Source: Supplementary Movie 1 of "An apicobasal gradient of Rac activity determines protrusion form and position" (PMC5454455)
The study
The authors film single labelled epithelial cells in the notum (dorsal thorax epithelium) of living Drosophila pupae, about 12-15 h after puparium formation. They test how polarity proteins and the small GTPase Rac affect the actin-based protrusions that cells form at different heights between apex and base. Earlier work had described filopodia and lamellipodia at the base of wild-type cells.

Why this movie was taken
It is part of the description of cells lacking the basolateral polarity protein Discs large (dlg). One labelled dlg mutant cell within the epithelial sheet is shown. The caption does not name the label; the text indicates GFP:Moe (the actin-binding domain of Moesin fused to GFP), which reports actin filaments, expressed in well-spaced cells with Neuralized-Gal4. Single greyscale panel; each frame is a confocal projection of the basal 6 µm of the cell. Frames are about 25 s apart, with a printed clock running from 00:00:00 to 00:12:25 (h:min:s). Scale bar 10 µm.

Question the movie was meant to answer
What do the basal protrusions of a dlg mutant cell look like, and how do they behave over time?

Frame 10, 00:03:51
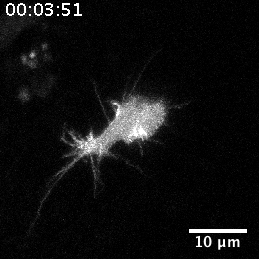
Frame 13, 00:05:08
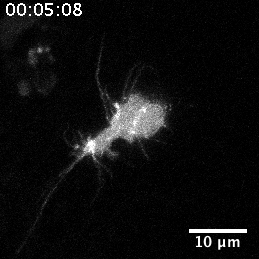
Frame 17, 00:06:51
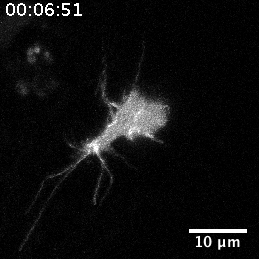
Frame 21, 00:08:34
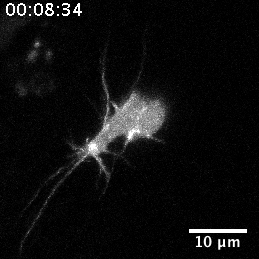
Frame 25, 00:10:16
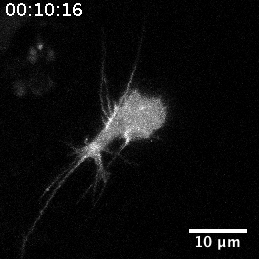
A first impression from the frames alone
The lobe actin streak ends as a stationary punctum at one end of its former line. Seen: a linear GFP:Moe streak spans the lobe in frames 11-15. It fades, then returns on about the same line in frames 19 and 22. From frame 23 to frame 30 a compact punctum stays near the streak's inner end, while the margin patch marks its other end. Puncta near both ends may already be present in frame 8. The notes follow the streak but not this punctum. Inference: two fixed sites may be joined intermittently by an actin cable, as in a basal adhesion or podosome-like anchor. Alternatively, the lobe may be folding over an unlabelled neighbour's protrusion. A persistent anchor fits poorly with a travelling actin wave.

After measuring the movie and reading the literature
Actin streak in one cell leaves a spot
In one fly skin cell lacking the polarity protein Discs large, an actin streak across the cell body came and went along nearly one line and then left a small spot near its inner end for the last three minutes; what the streak and spot are could not be tested, though a small surface protrusion seen face-on is the likeliest explanation.

This is one event in one cell, and the test that would decide its nature, the height of streak and spot in the original z-slices, cannot be run on the projected movie.

What is seen: a GFP:Moe line crosses the lobe in frames 11-16, fades by 18, returns in 19, fades, and returns in 21-22 within 0.5 um of its first course. It beats random line placements at nominal p<0.05 in 6 of 30 frames, but uncorrected and with a search that favours it. A compact spot is present in 9 of 9 frames 22-30 near the streak's former inner end, still to 0.5 um, while the upper margin advances past it. It is no repeated frame and appears when the image is least clipped.

What counts against the reader's picture: signal at the spot drops close to the surround in frames 17-20, so it is not continuous. The brightest lower margin patch changes place by over 2 um, although two patches coexist and a weak one already lies near the later site in frame 8, so a fixed lower site is neither shown nor excluded. The early upper spot lies nearer the margin, under a short filopodium in frames 3-4. 'Two fixed sites joined by a cable' is therefore unproven.

Likeliest cause, inferred: a protrusion seen face-on. Such cells are columns, each frame flattens 6 um, and the lower margin patch bears a filopodium from frame 21. In one dim lgl cell a similar structure goes from spot to rod to curl. That comparison is n = 1, another genotype, and may be a neighbour's protrusion. Against this reading, the dlg streak does not curl or sweep, and the later filopodium runs about 20 degrees off its axis. The wild-type body is clipped, so there is no control.

An adhesion anchor remains a rival. Losing another septate-junction component in this tissue gives basal integrin/F-actin clusters, filopodial roots seed adhesions in cultured cells, and a basement membrane exists by 14 h. None was tested in this cell.

The paper uses the movie only for normal basal filopodia; its slices of another dlg cell show unannotated basal spots. Only the time sequence is unreported, and most likely it is ordinary protrusion behaviour.

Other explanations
(a) Basal adhesion or anchor with an intermittent actin bundle (the reader's inference), about 20%. For: still spot while the margin advances; streak reforms on its line; a weak margin patch near the later lower site exists in f8; loss of another septate-junction component in this tissue gives basal integrin/F-actin clusters. Against: spot near background in f17-20; the brightest lower patch is not at one place; no adhesion marker, untested.

(b) Crease over an unlabelled neighbour's process, about 15%. For: holds a line without curling. Against: a lone spot is awkward. Neighbours are dark, so untestable.

(c) Unrelated spot (actin-coated vesicle or old filopodium root) that happens to lie at the streak's end, about 12%. For: gap in f17-20 and similar spots elsewhere at this lobe. Against: within 0.5 um of the end.

(d) Travelling wave along or across the streak, about 3%: the line does not translate.

(e) Noise, drift or repeated frames for the spot: rejected for f22-30.

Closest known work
Nearest: PMC10959524 (opened, passages). Pupal notum clones lacking the septate-junction component Anakonda have basal beta-integrin clusters with F-actin and Vinculin structures, read by its authors as focal-adhesion contacts. Same tissue; Dlg is listed there as a septate-junction resident. Differs: aka not dlg, 16-19 h APF, no single-cell streak-to-spot dynamics in passages read. Left as new: only the time sequence, in one dlg cell.

PMC5454455 (source, opened): same cell, marker and movie; basal filopodia reported, this sequence not.

PMC3396643 (opened, passages): in cultured fibroblasts filopodial bundles and roots are preferred sites of focal complexes and nascent actomyosin bundles. Different system.

PMC10958205 (opened, passages): thin basement membrane under the notum at 14 h APF, so a matrix anchor is possible.

PMC10511103 (opened, passages): basal signalling filopodia of bristle precursors at about 14 h; no cell-body streak in passages read.

PMC11001887, PMC7263567 (search openings only): follicle-cell basal actomyosin with focal adhesions/integrin.

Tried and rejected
Lobe-mask registration follows shape change as well as motion; lab-frame and margin positions used instead. Kymograph: distance axis mis-scaled (true line 7.3 um), used only qualitatively. Random-line test: unequal offset search favours the streak, so its p values are indicative only. Exact collinearity of streak and later filopodium: rejected; the automated trace was often captured by the foot and only clean points were used. A single sliding lower patch: not established, two patches coexist. Wild-type control: clipped, no usable negative. Identity of the f3-8 spot with the late spot: not supported. Searches found no report of this sequence.

